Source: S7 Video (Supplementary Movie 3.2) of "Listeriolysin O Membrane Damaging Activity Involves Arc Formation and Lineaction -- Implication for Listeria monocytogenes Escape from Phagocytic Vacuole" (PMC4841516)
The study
The authors use high-speed atomic force microscopy (HS-AFM) to film purified listeriolysin O (LLO), a cholesterol-dependent toxin of Listeria monocytogenes, on artificial lipid bilayers supported on mica, varying membrane cholesterol and pH. No cells are present.

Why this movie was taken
It is one of a cholesterol series (0, 10, 20 and 40 mol%) at pH 5.6; here the DOPC bilayer contains 10 mol% cholesterol. LLO is added to 500 nM, at room temperature, in MES/NaCl buffer with EDTA. Single panel, no fluorescence: colour reports height, brighter being higher, with a full colour scale of 13 nm. In the paper's typical frames with LLO, the darkest areas are membrane surface and brighter structures are protruding LLO; bare mica can also be exposed beside bilayer patches. Nothing is labelled in these frames. Image width 600 nm (about 2 nm per pixel); 3 s per image, 199 frames, so about 10 min if none were skipped. The time of LLO addition relative to the first frame is not stated.

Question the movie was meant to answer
What, if anything, happens to a bilayer with 10 mol% cholesterol exposed to LLO, where and how fast?

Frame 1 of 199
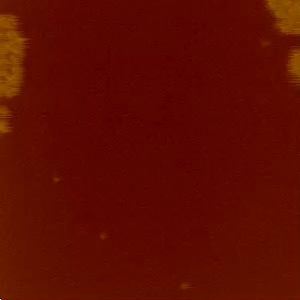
Listeriolysin O (LLO) is a secreted, cholesterol-dependent toxin that helps Listeria escape the acidic phagosome, here reduced to purified protein and a DOPC bilayer with 10 mol% cholesterol on mica. From other work on this family, monomers bind cholesterol, join into arcs or rings about 11 nm tall, then collapse to about 7 nm as transmembrane hairpins insert and open a pore [PMC5381700, PMC4381977]. Efficient binding, by LLO too, has been reported to need over 40 mol% cholesterol [PMC5381700], so this is a demanding membrane for the toxin.

At this moment most of the field is low and smooth, and is most likely intact bilayer. In this study's 0 mol% movie, bilayer was just as smooth under LLO, whereas exposed mica became dotted and then covered with grainy protein. The raised plateaus at the margins, the largest about 170 nm long, already have grainy, pitted tops like that protein, so LLO has probably acted here before filming began. No arcs, rings or pores resolve. The few specks on the smooth surface could be LLO, but the study's movie of bilayer formation shows similar ones, so membrane defects or debris are as likely.

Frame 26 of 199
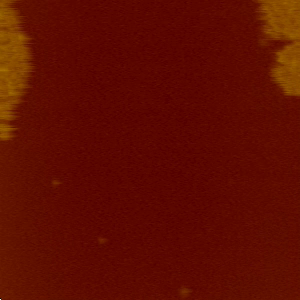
The grainy, probably LLO-rich patches are growing sideways from their existing edges, whereas nothing new appears on the smooth membrane between them. The lower right patch advances about 35 nm in roughly 75 s (about 0.5 nm/s), and the patch above it widens so that the gap between them narrows. On the left, two pieces have joined into one band that also lengthens. The specks shift together by only about 10 nm, nearly at right angles to the right patch's advance, so drift cannot explain the growth.

Edge growth suits LLO acting where grainy layer meets membrane, a border where lipid may be exposed and new molecules gain neighbours. A bilayer island spreading over mica is the weaker reading: the tops are grainy where plain bilayer in this study is smooth, and bare mica under LLO should have collected protein by now. The left patch's pits have become indistinct, probably by filling in. The specks hold their spacing, so they are probably anchored rather than diffusing in the fluid bilayer. No arcs, rings or pores resolve.

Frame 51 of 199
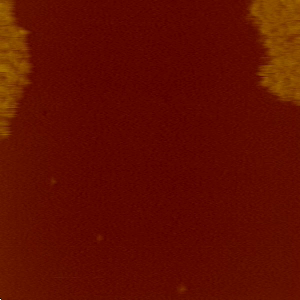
The two right-hand patches fuse into one continuous grainy sheet. The cleft between them is still visible about 50 s into the interval, then closes within roughly 12 s, leaving a shallow notch at the edge and no clear seam. The strip of smooth membrane caught between two fronts is therefore converted completely, or nearly so, to one shared height.

Growth is at its slowest here: the layer gains only about 50 nm² per second across the field, less than half the rate of the previous interval. Corrected for the drift shown by the specks, the lower right edge advances about 20 nm in 75 s (roughly 0.3 nm/s), and the left patch barely moves. Such uneven progress suggests that some borders are better sites for LLO than others, perhaps through local lipid packing or pinning to the mica, though the tip could also stall one edge.

The tops look more mottled, possibly only better tip contrast, and show no recognisable arcs, rings or pores. The smooth surface gains no assemblies, so LLO is not visibly attacking intact membrane away from an existing border.

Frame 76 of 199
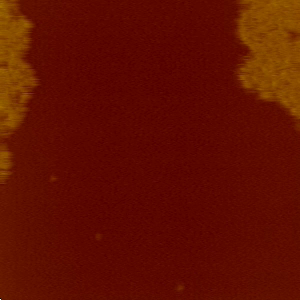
The grainy layer keeps advancing into smooth membrane from its existing edges, now on both sides. Corrected for the specks' drift of a few nanometres, the lower lobe of the right sheet advances about 35-40 nm (0.5 nm/s), so the earlier slowing was not a lasting trend. Along the field margin its lower flank extends about 50 nm, nearly all in the last 40 s.

A separate strip also appears below the left band, first as broken streaks and then as a compact piece about 75 nm long. It is probably the front of a larger patch entering the field, with loosely held rim molecules that the tip displaces. Growth on both sides suggests that any border with the membrane can serve LLO, though not equally fast.

A small, irregular depression settles in the right sheet at the site of the closed cleft, becoming clear about 25 s into the interval. It is probably an unfilled gap left by incomplete fusion, and lacks the raised rim expected of an LLO pore. The smooth membrane still gains no assemblies, so the toxin works at existing rims rather than by new nucleation.

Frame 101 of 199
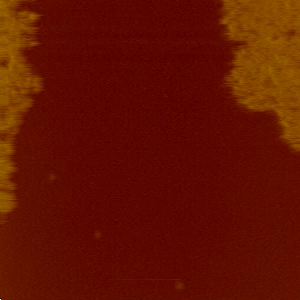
The grainy layer keeps advancing over the smooth membrane from its existing rims. After allowing for the specks' drift of about 4 nm, the right sheet's two lobes move about 30 and 20 nm in 75 s (roughly 0.3-0.4 nm/s), while its lower flank extends almost 50 nm along the margin. The strip on the left lengthens by about 60 nm and merges with the band above, again at one shared height. Repeated joining with no lasting ridge suggests that LLO packs against LLO wherever fronts meet, using up the membrane border between them.

A taller object, roughly 30 nm across, appears on the right sheet within a few seconds. It stays in nearly the same place for about 70 s, fading in some scans, and is missing from the last one. One missed scan does not show that it has left; the tip may simply have pushed it aside or passed over it. It could be a clustered LLO oligomer, a protein aggregate, a small vesicle or lipid displaced from the membrane; with the related toxin suilysin, such tall features on pore-covered membrane were read as ejected lipid [PMC4381977]. The smooth surface still gains no assemblies.

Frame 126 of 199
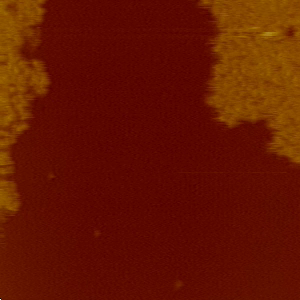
The grainy layer is still advancing into membrane, fastest on the right sheet, where the notch between its two lobes fills within roughly 25 s. Allowing for drift of a few nanometres, the lower lobe then pushes sideways and downward by about 35 nm each (0.5 nm/s), so there is no sign that toxin or susceptible membrane is running out. Much of the left band's rim gains only about 10-15 nm. Preferential filling of the notch suits LLO adding where it gains most neighbours, and a strongly curved membrane edge may also be easier to disrupt.

The tall, streaked object keeps blinking at nearly the same site, missing for one or two scans at a time before being seen again. It is probably loosely held or repeatedly displaced by the tip, though new particles could land at the same place. The depression beside it persists while the outer rim fills in, so the layer behind the front is not visibly flowing outward. Without a resolved raised ring, the depression cannot be called an LLO pore, and the smooth membrane still gains no assemblies.

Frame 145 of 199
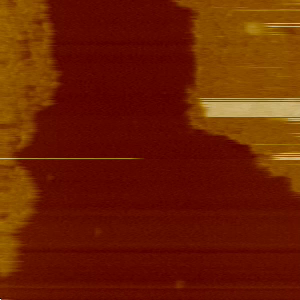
The grainy layer now consumes smooth membrane about three times faster than before, at roughly 680 nm² per second against 220 in the previous interval. Its right front advances about 40 nm in 57 s (0.7 nm/s), and the lower notch is largely filled within about 40 s, while the specks barely move. On the left, material that begins as a broken fringe consolidates into a band extending roughly 130 nm farther along the margin. Longer rims and faster fronts both contribute, as they would if each stretch of membrane lost gives LLO more border to work on. The smoother right rim probably reflects LLO filling hollows.

New here is tall, unstable material, mostly over the right sheet. The sheet's mottling fades as streaks appear, while the left band stays mottled until the last scan, and finally a flat, much higher block forms whose top and bottom edges follow scan lines. It could be a toxin cluster or displaced lipid lifted or dragged by the tip; tip instability could also produce it. The streaks mostly spare the smooth membrane, so the disrupted layer may be what holds this material. No arcs, rings or pores resolve, and streaking obscures the small depression.

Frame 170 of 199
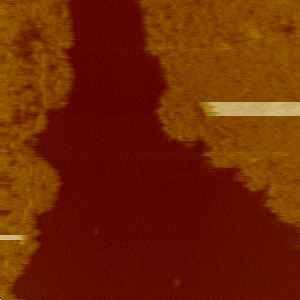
The grainy layer keeps consuming membrane at nearly the same high rate, about 660 nm² per second, advancing from both sides and halving the strip of smooth membrane between the sheets from roughly 285 to 145 nm. With only a few nanometres of drift, the right rim gains about 60 nm at its lobe (0.8 nm/s) and more higher up, while the left band gains 40-50 nm. The left rim also overruns an anchored speck, so such specks don't block growth.

The right rim becomes stepped and lobed again, which suits patchwise addition of protein better than a fluid edge rounded by line tension. Thin curved ridges beside shallow hollows now show better on the left band. They could be packed LLO arcs or just surface texture; none forms a clear ring. The hollows stay above the smooth surface, so no bare mica is seen, although protein could fill any place from which lipid has gone.

The tall block recurs over nearly the same scan lines throughout, narrowing slightly, and doesn't follow the advancing rim. Something on the layer, perhaps an LLO cluster or displaced lipid, probably lifts the tip each pass, exaggerating its extent. A shorter version appears on the left band, again sparing the smooth surface, where no assemblies form.

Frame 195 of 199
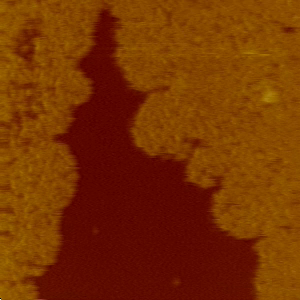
The grainy layer advances faster still, about 1,000 nm² per second, and the sheets meet at the top of the field within the last 12 s or so, joining at one height. With about 2 nm of drift, most of the facing rims gain 40-60 nm (0.5-0.8 nm/s). A new front entering at the lower right advances about 85 nm and merges with the sheet above, so the membrane is now being consumed from several borders at once.

Behind these rims, the left pits and the small right depression stay put, and one rim notch is overrun into an enclosed hollow. The interior is therefore not visibly carried outward, which favours LLO adding at the rim over a sliding bilayer. Whether lipid remains beneath the new layer cannot be seen: on bare mica in the 0 mol% movie, LLO built a layer as tall as bilayer, so lost lipid need not show as a drop.

The tall blocks last about 15 s into the interval, then vanish within about 6 s, leaving intact grainy sheet; an approximately 30 nm object later appears near the right one. No ring or pore is resolved, and the smooth membrane still nucleates nothing.

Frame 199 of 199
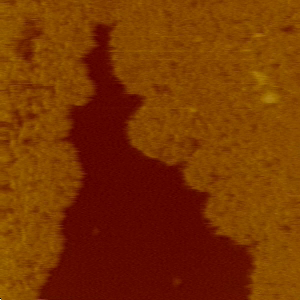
The grainy layer is still consuming smooth membrane as the movie ends. Its two sheets zip together from the top of the field, the junction moving about 30 nm in 12 s (roughly 2.5 nm/s). Most facing rims move only about 5-15 nm with the specks still, so this speed largely reflects edges converging at a narrow angle, not faster toxin supply.

A cleft between two right-hand lobes seals at its mouth, leaving a shallow hollow in place, while a notch at the lower left fills. Material is therefore still being gained at rims, with imperfect packing where fronts meet. A second tall object appears beside the first, perhaps an LLO cluster, vesicle or displaced lipid.

Over the full movie, the grainy layer grows from marginal patches to about two thirds of the field, leaving one shrinking tongue of smooth membrane. In this study's 20 mol% movie, a similarly smooth field gives way to grainy layer and is described as membrane disruption, whereas at 0 mol% the bilayer edge holds. Slow, border-driven disruption by LLO is therefore the best reading here, although no ring or pore is resolved and the fate of the lipid is not seen.

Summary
Known mechanism: LLO binds membrane cholesterol, oligomerises into arcs or rings, then inserts to open pores. In this movie a grainy, raised layer, most likely rich in LLO, advances at its borders into smooth bilayer. At 0 s (frame 1) it covers about 3-4% of the field, as marginal patches. The right-hand patches fuse by 150 s (frame 51). Coverage reaches roughly 20% by 375 s (frame 126), 45% by 507 s (frame 170) and 68% by 594 s (frame 199), when the two sheets are zipping together. The layer gains only about 50-220 nm²/s up to frame 126, then about 650-1,050 nm²/s, as rims lengthen, new fronts enter and fronts speed up. New layer joins existing rims and nothing nucleates on the smooth membrane. Tall objects come and go on the layer. The assignment rests on companion movies: at 0 mol% cholesterol, bilayer stays smooth with a fixed edge while bare mica fills with grainy protein; at 20 mol%, a smooth field turns grainy in what is described as membrane disruption.

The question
Mostly. With 10 mol% cholesterol at pH 5.6, smooth membrane is lost to a grainy layer from its borders, at about 400 nm²/s on average over 10 minutes (compare frames 1, 51, 126, 170 and 199). The study's captions give 600 nm²/s at 20 mol% and 1,200 nm²/s at 40 mol%, so damage appears to increase with cholesterol, although the rate here changes so much with time that its average is only a rough guide. Even this slow attack is notable, because efficient LLO binding has been reported to need over 40 mol% cholesterol [PMC5381700]. No frame resolves a ring or pore, so insertion is undecided. Nor is it seen whether lipid leaves or stays under the protein: at 0 mol%, LLO on mica grew as tall as bilayer, so lost lipid need not leave a dip. Unknown addition time prevents measuring any lag.

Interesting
1. Rims grow while the smooth membrane nucleates nothing. LLO may act mainly at the edge of the bilayer, where lipid is exposed, or lateral contacts may stabilise it; either would make damage self-accelerating as the border lengthens. The pattern and the acceleration are certain, the cause is not. Test: compare continuous bilayer with bilayer given ready-made edges, at several LLO doses, with labelled LLO and lipid.

2. Hollows stay in place behind the fronts: the small right depression, at the site of a closed cleft, lasts from about frame 59 to 199, and a left rim notch (frame 126) is an enclosed hollow by frames 170-199. This argues against a sliding bilayer and suggests a jammed protein layer, or defects pinned to mica. Persistence is fairly certain, packing a guess. Test: FRAP of labelled LLO and lipid, plus higher-resolution AFM.

3. Tall material appears on the layer but mostly not on the smooth membrane (frames 126, 170, 199). It could be second-layer LLO, vesicles, tip-dragged aggregates or lipid displaced by the toxin, as proposed for suilysin [PMC4381977]. Confidence is low, because the frame 170 blocks follow scan lines. Test: vary tip force and scan direction, and image labelled lipid and LLO.

